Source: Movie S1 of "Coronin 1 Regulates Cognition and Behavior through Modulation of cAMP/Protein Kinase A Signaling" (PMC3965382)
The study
The authors study the protein coronin 1 in mouse behaviour, neurons and cultured cells, and test whether it has a role in cAMP/protein kinase A signalling. Part of the work uses Mel JuSo cells, a cultured line that normally lacks coronin 1, with or without introduced coronin 1.

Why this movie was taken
It is the live recording of a coronin 1–expressing Mel JuSo cell; a companion movie films control cells without coronin 1. The cell carries ICUE3, an Epac1-based FRET sensor: when it binds cAMP, FRET falls and the CFP/YFP emission ratio rises. Colours show this ratio, calculated pixel by pixel after background correction (bar 0 to 3: blue low, green and yellow intermediate, red to white high). Isoproterenol, a β-adrenergic agonist, is added at 25 s (5 µM in the movie caption; a figure legend says 10 µM). Single panel, 63× oil objective. Printed clock 0 to about 5 min, so distinct frames are about 0.7 s apart. Scale bar 20 µm.

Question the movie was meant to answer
Does the cAMP sensor ratio change in this cell after isoproterenol, and if so when, where and by how much?

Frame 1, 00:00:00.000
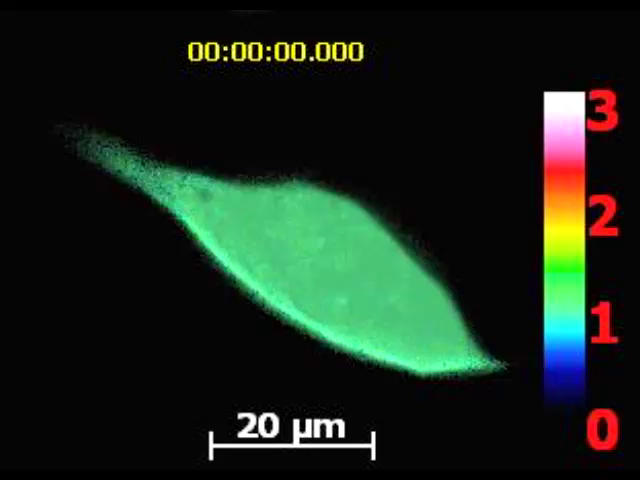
This spindle-shaped Mel JuSo melanoma cell, about 55 µm long including its thin process, is resting before stimulation, with a sensor ratio of about 1.2 throughout its body. The ratio reflects the balance between cAMP synthesis by adenylyl cyclases at the membrane and breakdown by phosphodiesterases in the cytosol. ICUE3 carries Epac1's cAMP-binding domain between two fluorescent proteins; cAMP binding opens it, FRET falls and the CFP/YFP ratio rises. The low, even ratio fits low basal cAMP, although without calibration it gives no concentration.

Isoproterenol at 25 s should test the usual chain: β-adrenergic receptor, Gαs, adenylyl cyclase, cAMP, then protein kinase A and Epac. Coronin 1, a WD-repeat protein best known for its links to actin and the cell cortex, has been introduced into this cell, so the question is whether it affects that chain; only comparison with the coronin 1-lacking control can answer it.

The body shows no standing cAMP gradient or hot spot. One long margin carries a brighter signal, but its ratio matches the interior, so it marks more sensor or a sharper edge and not a membrane cAMP pool. The grainy signal in the tapering process probably reflects little sensor in a thin volume.

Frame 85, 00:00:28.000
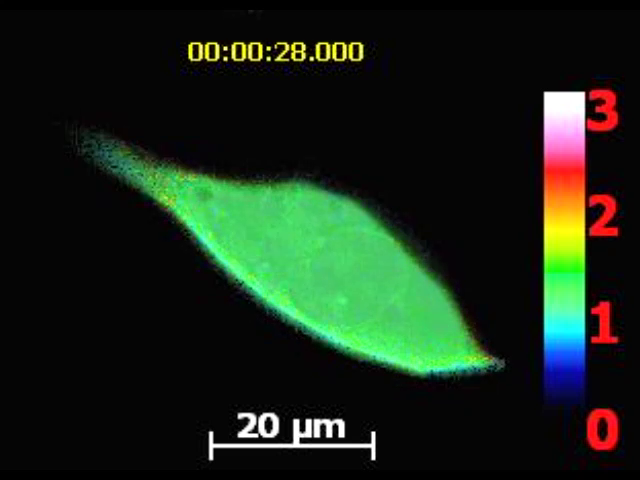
The cell has probably begun to make cAMP, within about 3 s of isoproterenol addition. Its ratio stayed flat, near 1.2, until 24.7 s, so basal synthesis and breakdown were in balance. It then stepped up by about 0.04 at 25.3 s, held for over a second, and began to climb from about 27 s, reaching nearly 1.3 by 28 s. The first small step coincides with the addition itself and could be a fluid or focus disturbance; the climb that follows is better evidence of the receptor–Gαs–adenylyl cyclase chain, which in other cells acts within seconds.

The rise looks uneven. The neck of the process and the opposite tip lead slightly and contain scattered high-ratio pixels, while an oval region, probably the nucleus, lags a little behind the surrounding cytoplasm. cAMP made at the membrane could build up fastest in thin regions, with their large surface for little volume, and reach the nucleus later. However, opposite margins now shift in opposite directions, one high and one low, which suggests slight movement or channel misalignment; the broad cytoplasmic change is safer evidence than the edges.

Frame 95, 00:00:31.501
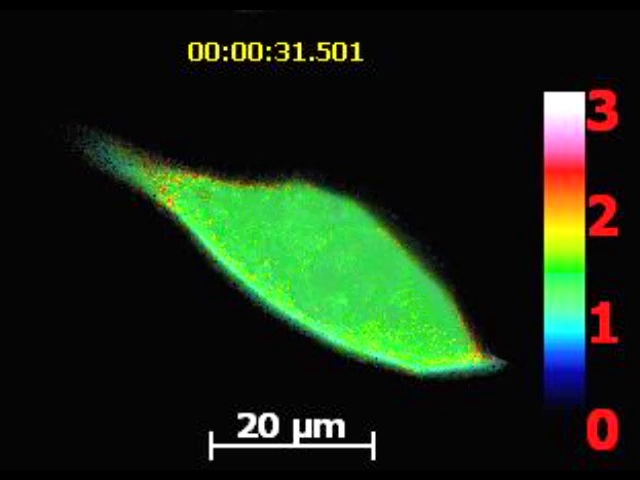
The cell is now clearly accumulating cAMP: synthesis is outrunning phosphodiesterase breakdown. The ratio climbs steadily over these 3.5 s, reaching roughly 1.4–1.5 in most of the body. A progressive rise without a reversal makes the addition artefact I raised earlier less likely, and fits continuing Gαs-driven adenylyl cyclase activity.

The cytoplasm leads at both tapered ends and in a band inside one long margin, with many pixels near 1.6–1.8 and some above 2 at the neck. The oval, probably nuclear, region also rises but stays lower. Thin cytoplasm close to cyclase-bearing membrane should fill first. Freely diffusing cAMP would cross 10 µm in about a second or less, so a lag lasting several seconds would suggest that binding proteins, including the sensor itself, and phosphodiesterases slow its spread. Noise from thin, dim regions could exaggerate the pattern, and the opposite-signed margins still look like misalignment.

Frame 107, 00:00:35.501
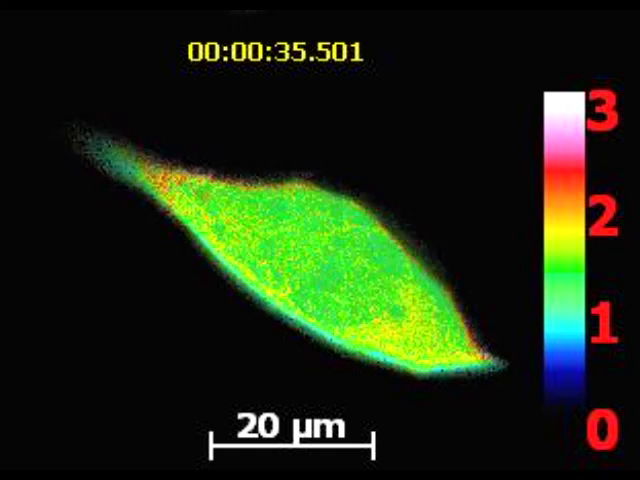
The cell keeps making cAMP faster than phosphodiesterases remove it, with no plateau 10 s after isoproterenol. Over these 4 s the rise is progressive, and much of the cytoplasm now reads about 1.5–1.6. It reaches roughly 1.7 in the wedge beyond the probable nucleus and at the neck of the process, so sensor occupancy is growing at both ends.

The oval region also rises but reads nearer 1.4–1.5, and its contrast with the wedge has sharpened. The lag has now lasted several seconds, longer than free diffusion alone should need. A labelled cAMP analogue moved at only about 5 µm²/s in HEK293 cells, partly because protein kinase A binds it (PMC4726171); at that rate 10 µm would take several seconds, so buffered spread could suffice. Local breakdown, slower sensor response or slow nuclear entry remain possible.

Cytoplasm under the convex margin lags too, at about 1.4, although it is thin and lies against membrane. With the low distal process, whose dim signal makes its ratio unreliable, this weakens my simple surface-to-volume explanation and suggests that the lag is not special to the nucleus.

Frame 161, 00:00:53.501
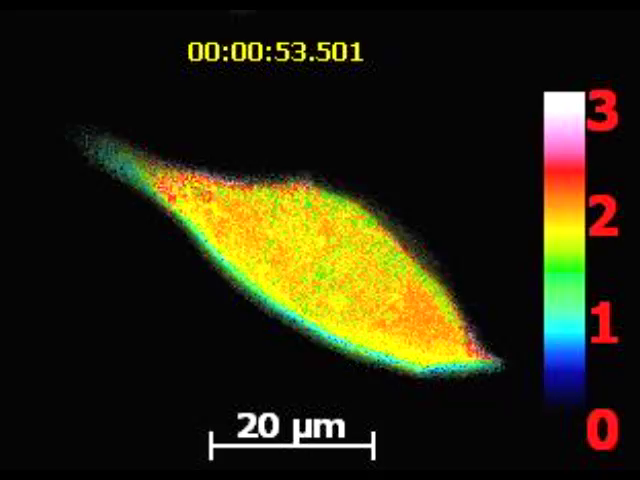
The cell's cAMP is now rising throughout its body, and the probable nuclear region is catching up. Synthesis still outpaces breakdown 28 s after isoproterenol: most of the body reads about 1.8–2.1, against about 1.2 at rest. The climb, steepest until about 36 s, slows progressively without a clear plateau. Phosphodiesterase activity rising with cAMP, perhaps boosted by protein kinase A, which activates long PDE4 forms (PMC4346272), could explain the slowing, as could early receptor desensitization or sensor approaching saturation.

The wedge beyond the oval levels off first, near 2.0–2.1 by about 46 s. The oval trails it most at 40–44 s, by about 0.3 units, and is still nearly 0.2 below it now. That favours delayed filling, or slower sensor binding there, over a lasting barrier, though a saturating sensor in the wedge would also narrow the difference.

Cytoplasm under the convex shoulder and margin is now the slowest part of the body, at about 1.7–1.8. The nuclear envelope therefore cannot be the whole cause of delay; uneven cyclase or phosphodiesterase activity, or channel offset near this edge, could contribute. The distal process and concave margin stay low, where dim signal and misalignment remain likelier causes than cAMP-free compartments. Coronin 1's contribution still requires the control.

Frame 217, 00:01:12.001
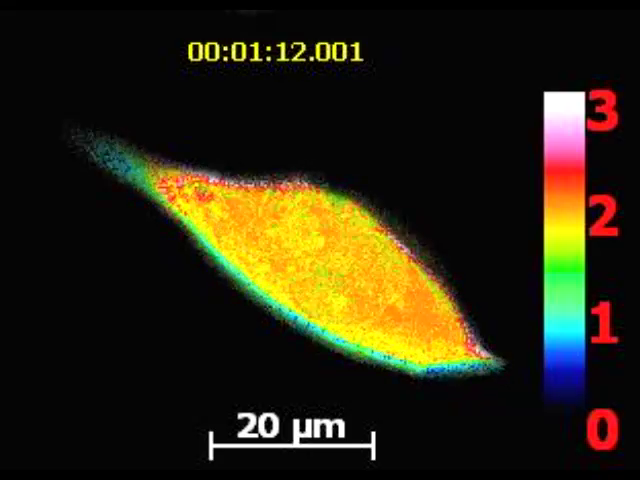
The cell is approaching a balance between cAMP synthesis and breakdown, but has not clearly reached it. Over these 18.5 s most of the body climbs only about 0.1 units, to roughly 1.9–2.1, far slower than in the first 20 s after isoproterenol. cAMP remains high with no sign of decline 47 s after addition, so receptor desensitization and phosphodiesterases have not yet overcome cyclase output. A sensor nearing saturation would also flatten the curve, and this cell alone cannot separate the two.

The probable nuclear region has nearly merged with the cytoplasm, within about 0.1 units of the wedge, which has itself stopped rising. This supports slow equilibration rather than a lasting barrier. The thin cytoplasm under the convex shoulder and margin is last to fill: it is still climbing and reads about 1.85–1.95.

The opposite margins diverge further, one above 2.5 and the other near or below 1, while the cell keeps its shape; this strengthens the case for channel misalignment or drift over membrane cAMP pools. The distal process now falls slightly below its resting ratio, although its signal is dim.

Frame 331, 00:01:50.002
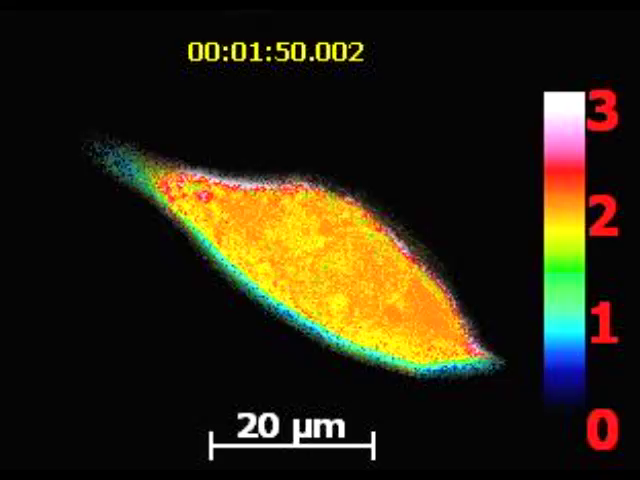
The cell is now holding cAMP at a raised plateau, with synthesis and breakdown close to balance 85 s after isoproterenol. Over these 38 s most of the body stays near 2.0–2.1, gaining less than 0.05 units, with no decline. The last part to fill, the thin cytoplasm under the convex margin, reaches about 2.0. A true steady state would need continuing cyclase activity to offset phosphodiesterases; net receptor desensitization is not yet visible. A saturated sensor would also look flat and could hide further cAMP changes.

The probable nuclear region is now steady within 0.1 units of the wedge, separated only by a faint curved boundary, which further weakens the idea of a lasting barrier. A small round spot at the neck, dim since rest, climbs from about 2.2 to 2.5 while the cytoplasm around it has already levelled off; it is probably a vesicle or organelle that distorts the ratio through sensor exclusion or autofluorescence, rather than a cAMP source.

The high-ratio margin becomes more continuous while the opposite margin stays low, again fitting slow drift between channels. The distal process appears about 1 µm shorter, through modest retraction or fading of its dim signal.

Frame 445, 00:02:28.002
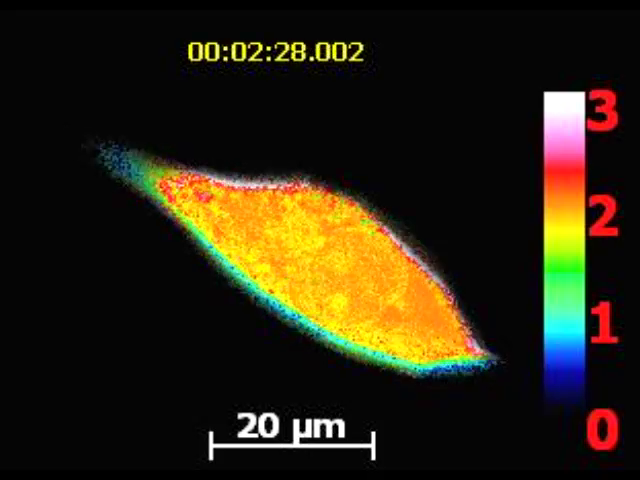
The cell is holding its cAMP plateau 123 s after isoproterenol, with no measurable rise or fall over these 38 s: most of the body stays near 2.0–2.1. Because cAMP would normally be hydrolysed quickly, a sustained level probably means that cyclases are still working and phosphodiesterases are matching them. Receptor desensitization, which in many cells develops over minutes, has not produced a visible decline. If the sensor is near saturation, however, moderate changes in cAMP could pass unseen.

A faint curved boundary still separates the mottled, probably nuclear region from the marginally higher wedge, by about 0.1 units or less, and continues round the side facing the convex shoulder. An outline this complete fits a nuclear envelope. So small and lasting a ratio difference could come from sensor environment or organelles as easily as from cAMP.

The round spot at the neck stays in place, as a persistent organelle would. The distal process continues its slow change: its visible tip recedes by roughly another 0.5–1 µm and its ratio slips from about 1.1 to 1.04. Slight retraction is possible, but a dimming signal combined with the growing channel offset would look similar.

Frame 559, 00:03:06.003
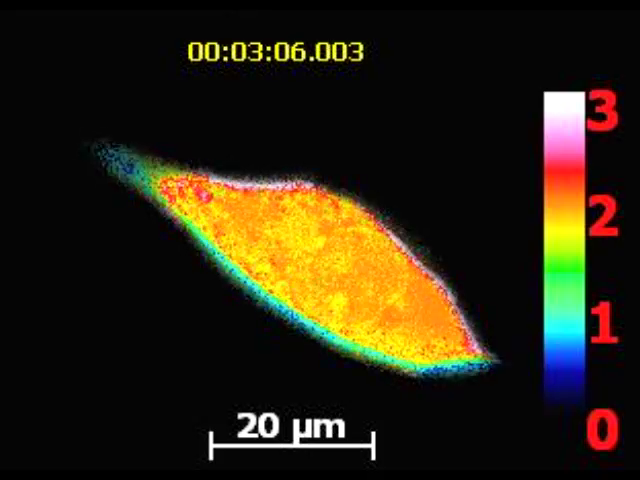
The cell is still holding its cAMP plateau 161 s after isoproterenol: most of the body stays near 2.0–2.1, with no change beyond frame-to-frame noise over these 38 s. The plateau has now lasted more than a minute, so cyclase output and phosphodiesterase breakdown are probably still balanced, with no visible net desensitization. A nearly saturated sensor could still hide a modest fall.

The wedge remains marginally above the mottled, probably nuclear region, with no new gradient, and the distal process and cell outline are essentially steady. There is no visible shape response accompanying the sustained signal.

The round spot at the neck stays in place, but a small low-ratio patch appears beside it for part of the interval. Such high–low pairing, with its polarity reversed relative to the cell margins, is what a channel offset would produce around a sensor-excluding vesicle. This tentatively favours exclusion over autofluorescence and further weakens any reading as a local cAMP source.

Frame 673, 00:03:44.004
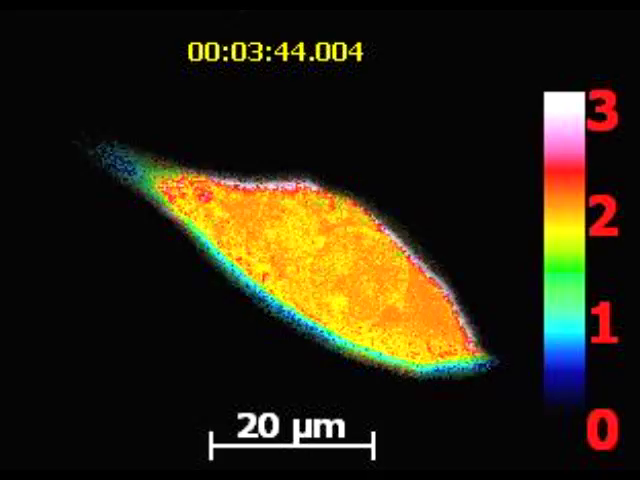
The cell still holds its raised cAMP plateau 199 s after isoproterenol, with most of the body near 2.0–2.1 and no change larger than about 0.01 units over these 38 s. There is no sign of net desensitization. cAMP has now stayed high for over two minutes, so continuing cyclase output probably still offsets phosphodiesterase breakdown, unless a nearly saturated sensor is masking a slow fall.

The probable nucleus keeps its edge, a thin, slightly lower-ratio arc facing both the wedge and the convex shoulder. This fits a nuclear envelope, where little sensor or a small channel offset could lower the ratio, and it need not mark a cAMP barrier because the two sides differ so little.

The neck spot persists, but its low-ratio partner has gone. A fixed channel offset around a sensor-poor vesicle should keep the pair together, so the partner is weaker evidence for exclusion than it seemed; a small moving organelle beside the spot could also have produced it. The cell shows no clear shape change.

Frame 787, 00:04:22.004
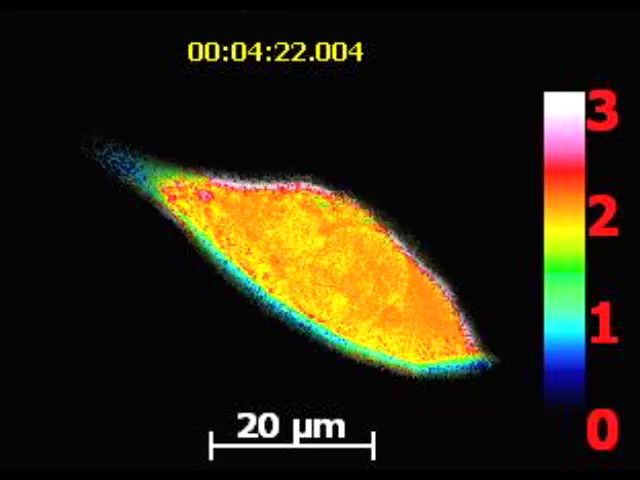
The cell is still holding its cAMP plateau 237 s after isoproterenol, with most of the body near 2.0–2.1 and no measurable drift over these 38 s. Cyclase output and phosphodiesterase breakdown therefore still appear matched, with near-saturation of the sensor the remaining caveat.

The main local change lies under the cell's convex shoulder, where a few micrometre-sized patches flicker down to about 1.5 beside the high-ratio margin. Weaker flickers occurred here in earlier minutes; they become more frequent from about 4:00, coming and going over seconds. A micrometre-scale cAMP hole is unlikely, since diffusion should refill it within about a second unless breakdown there were very intense. More probably, small vesicles or slight cortical movement alter the sensor signal in this thin edge, where channel offset already distorts the ratio.

The probable nuclear envelope keeps its thin arc facing both this shoulder and the wedge, which supports that identification. The neck spot is steady. The distal process dims a little further and its ratio slips to about 0.9, more likely from a failing, offset signal than from falling cAMP, since the body beside it does not change.

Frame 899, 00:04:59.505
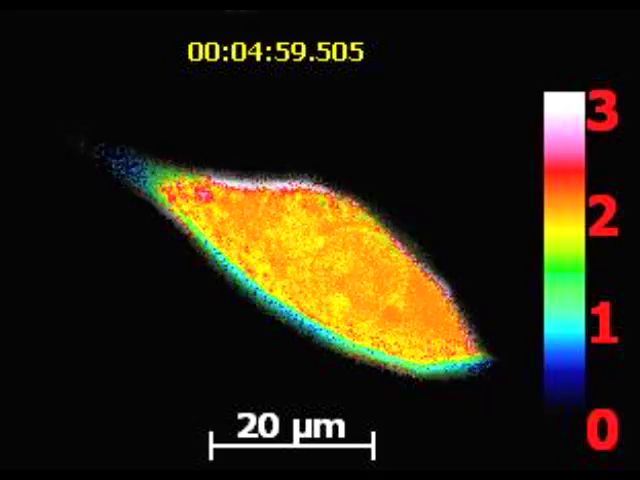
The cell ends the recording still holding its cAMP plateau, about 275 s after isoproterenol, with most of the body near 2.0–2.1 and no decline over these 37 s. Cyclases probably still match phosphodiesterase breakdown, so any receptor desensitization has had no visible net effect, though near-saturation of the sensor could hide a modest fall.

The low-ratio patches under the convex shoulder keep fading, reappearing and shifting slightly along the margin, and become rarer after about 4:40. They suit small moving vesicles or edge noise. The probable nuclear envelope stays faintly visible, with similar ratios on both sides. The distal process ends near 0.8, below its resting ratio, and its visible tip has drawn in by about another half micrometre; dim signal and channel offset make both hard to interpret.

Overall, the cell's ratio began rising within about 3 s of addition, climbed steeply for some 20 s and settled about 0.8–0.9 units above rest, with the probable nucleus and the cytoplasm under the convex margin lagging. This shows a robust, sustained cAMP response; whether it depends on coronin 1 requires comparison with control cells.

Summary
This coronin 1–expressing Mel JuSo cell converts a β-adrenergic stimulus into a sustained, cell-wide cAMP signal. From other cells, the expected chain is receptor, Gαs, adenylyl cyclase and cAMP, opposed by phosphodiesterases. Only the last messenger is observed here, through ICUE3.

At rest the ratio was even, about 1.2, and flat to 24.7 s. A 0.04-unit step coincided with addition at 25 s and may be a disturbance; the sustained climb began at about 27 s, reached about 1.5–1.7 across much of the cytoplasm by 35.5 s, and about 1.8–2.1 across most of the body by 53.5 s. Cytoplasm at the process neck and in the opposite wedge led; the wedge levelled off by about 46 s. The probable nucleus trailed it by up to 0.3 units at 40–44 s and caught up by about 72 s. Thin cytoplasm under the convex margin filled last, by about 1:50. From then to 4:59 the body held near 2.0–2.1. Continuing cyclase output probably balanced breakdown, with little net desensitization, although a nearly saturated sensor could hide later changes. The cell body largely kept its shape.

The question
Yes, the ratio changes, and this movie answers when and by how much clearly. Against the rest frame (0:00), the rise is detectable at 28 s, unmistakable by 35.5 s, and settles about 0.85 units above rest, a gain of roughly 70% as read from the bar, shown at 1:50, 3:06 and 4:59.

Where is answered only partly. The whole body responds, and the wedge's early lead at 35.5 s is visible, but opposite-signed margins suggest channel offset, so membrane pools cannot be judged. The ratio is not calibrated to concentration.

The companion control cell without coronin 1 also responds, but less: from about 1.14 at rest to 1.41 at 1:12 and about 1.5 late, a rise of 0.3–0.4. Its rise began near 18–20 s, before the stated addition time, so its addition time or baseline is uncertain. The contrast fits a role for coronin 1 in boosting cAMP production, but one cell each, with no vehicle addition, cannot establish it.

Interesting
1. The probable nucleus trails the wedge, reaching half its rise about 4 s later and 80% about 11 s later, and cytoplasm under the convex margin is slower still. The nuclear envelope is therefore not a sufficient explanation. Buffered diffusion, as measured in HEK293 cells (PMC4726171), uneven phosphodiesterase or cyclase activity, or slow local sensor response could contribute. The nuclear lag is fairly certain; the margin's is less so, because channel offset affects that edge. Test with a DNA stain, nucleus-targeted and cytosolic sensors, a cAMP-insensitive mutant and phosphodiesterase inhibition.

2. The plateau lasts over three minutes without decline. Receptors may desensitize weakly, or the sensor may be saturated. The flat ratio is certain; steady cAMP is not. Test with forskolin plus IBMX at the end, a lower-affinity sensor, and propranolol to see whether the ratio falls.

3. The distal process rises briefly to about 1.3, then falls below rest from about 1:12 to 0.8 at the end, and its visible tip recedes about 3–4 µm. Slight retraction is possible, since cAMP remodels processes in other cells, but fading dim signal or channel drift seems likelier; my confidence is low. Test with a membrane marker, raw CFP and YFP channels, and unstimulated cells.

